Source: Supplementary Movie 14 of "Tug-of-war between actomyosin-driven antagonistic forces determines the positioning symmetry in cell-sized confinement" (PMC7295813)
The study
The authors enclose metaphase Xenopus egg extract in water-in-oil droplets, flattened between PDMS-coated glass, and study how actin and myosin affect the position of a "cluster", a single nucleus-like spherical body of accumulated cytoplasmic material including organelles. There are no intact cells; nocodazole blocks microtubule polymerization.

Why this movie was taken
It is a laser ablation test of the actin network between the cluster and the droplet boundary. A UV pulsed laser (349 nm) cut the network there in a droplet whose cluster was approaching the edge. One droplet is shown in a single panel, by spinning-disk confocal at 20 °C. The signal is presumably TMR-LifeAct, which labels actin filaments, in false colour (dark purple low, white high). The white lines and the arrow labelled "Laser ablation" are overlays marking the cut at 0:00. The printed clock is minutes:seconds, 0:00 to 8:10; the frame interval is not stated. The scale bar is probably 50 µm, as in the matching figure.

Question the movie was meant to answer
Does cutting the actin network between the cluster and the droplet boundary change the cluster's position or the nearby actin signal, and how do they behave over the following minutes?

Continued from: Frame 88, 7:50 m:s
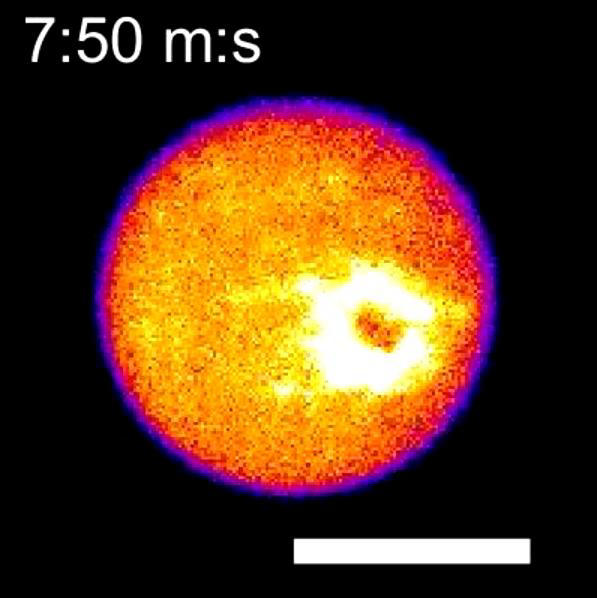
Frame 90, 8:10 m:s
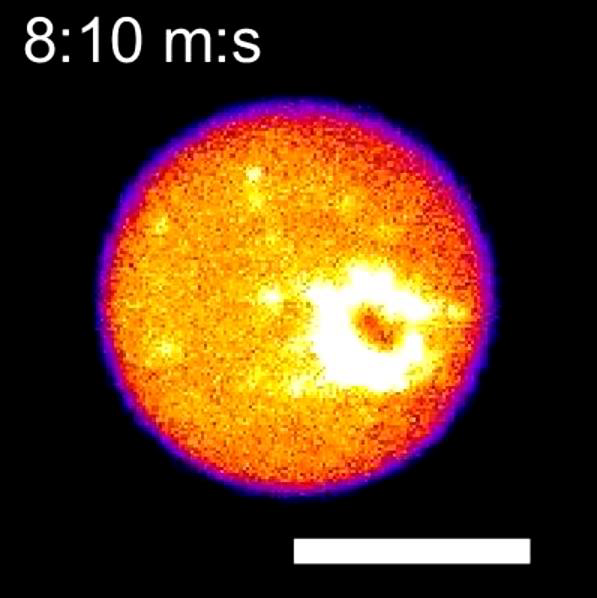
The bulk actin is contracting into discrete foci, continuing the round that began at 7:50. The strand extending from the shell toward the droplet's middle first brightens, its outer end drawing in by several micrometres (assuming a 50 µm bar), then separates into a compact patch a few micrometres from the shell. Myosin pulling the strand into a knot until its inner part thins or breaks would explain this order, although disassembly could also cut it. The lower patch steps about 3 µm toward the shell, while a diffuse streak in the upper bulk resolves into bright spots and others appear near the far boundary, probably newly assembled network condensing.

The bridge still spans the gap, with a compact spot again beside the boundary, and the core shows no clear net movement. At the end of the movie, the cluster therefore remains near the boundary: the cut caused no sustained recentering, and the actin link re-formed within minutes, but whether it holds the cluster there remains unproven.

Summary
In this droplet, extract actin keeps assembling and myosin probably contracts it, carrying material inward and maintaining an actin shell around the off-centre cluster. The cut at 0:00 produced no visible slit or fast recoil. By about 2:40 the shell had thinned on the cut side, its outer edge about 5 µm farther from the boundary (assuming a 50 µm bar) and more below the core, and the core's outline had shifted 1–2 µm inward. Meanwhile, bulk patches travelled inward and fused with the shell, most clearly at 1:20–1:40 and 2:20–3:00, which supports transport as well as local assembly. From 3:40 actin regrew near the old boundary patch, reached the shell by 4:10 and formed the marked bridge. From about 3:00 to 7:00 the core drifted outward, 3–4 µm in all, and the bulk-side mass thinned. The drift then stopped, and bulk actin rebuilt the shell. At 8:10 the cluster was still near the boundary and linked to it.

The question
Yes for actin, more weakly for position. After the cut the near-side shell retreated and the core's outline moved slightly inward, although its darkest part moved only about 0.6 µm, so shell remodelling may explain much of this. The cluster's approach to the edge therefore paused or slightly reversed for about three minutes. It then resumed at roughly 1 µm/min, and the drift about doubled in speed once the streak reached the shell. By 8:10 the centre of the core's outline lay about 2 µm closer to the boundary than at the cut, so recentering did not last. This fits the tug-of-war proposed for this system, with bridges pulling outward and contracting waves sweeping inward (PMC13639344); boundary attachments also decentre the contraction centre in similar droplets (PMC7173961). Proof is lacking: the cut is unconfirmed, the signal is saturated, there is no matched uncut droplet, and the drift began about a minute before the streak visibly reached the shell, while the bulk-side mass was thinning. A weaker inward pull could contribute. In two uncut droplets from the same study, clusters travelled toward the edge faster, about 6–9 µm/min, but from nearer the centre.

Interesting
First, the bridge's boundary end stays put until about 4:10, then shifts in small steps by 8–9 µm along the edge, toward the cluster's level, while the cluster drifts the same way along the boundary. The gradual shift favours a sliding attachment over replacement by a new patch, with moderate confidence. Frequent imaging with photobleached marks and re-cutting the bridge would test this.

Second, the core's outline narrows from about 14 to 10 µm between 0:00 and 3:10, and its area keeps falling afterwards. Contraction may compress the organelles, actin may cover the core's rim, or the cluster may move out of the focal plane. I am confident of the outline change but not of compaction. An organelle dye, z-stacks and unsaturated imaging would separate these.

Third, patches form, condense and join the shell in repeated rounds, mostly from the side away from the near boundary. In small extract droplets, waves are reported to be less clearly periodic and asymmetric: those from the near side are quickly absorbed, and those from the far side cross the droplet (PMC13639344). The rounds here are probably such waves; I found no fixed period. Kymographs, labelled myosin and graded myosin inhibition would test it.

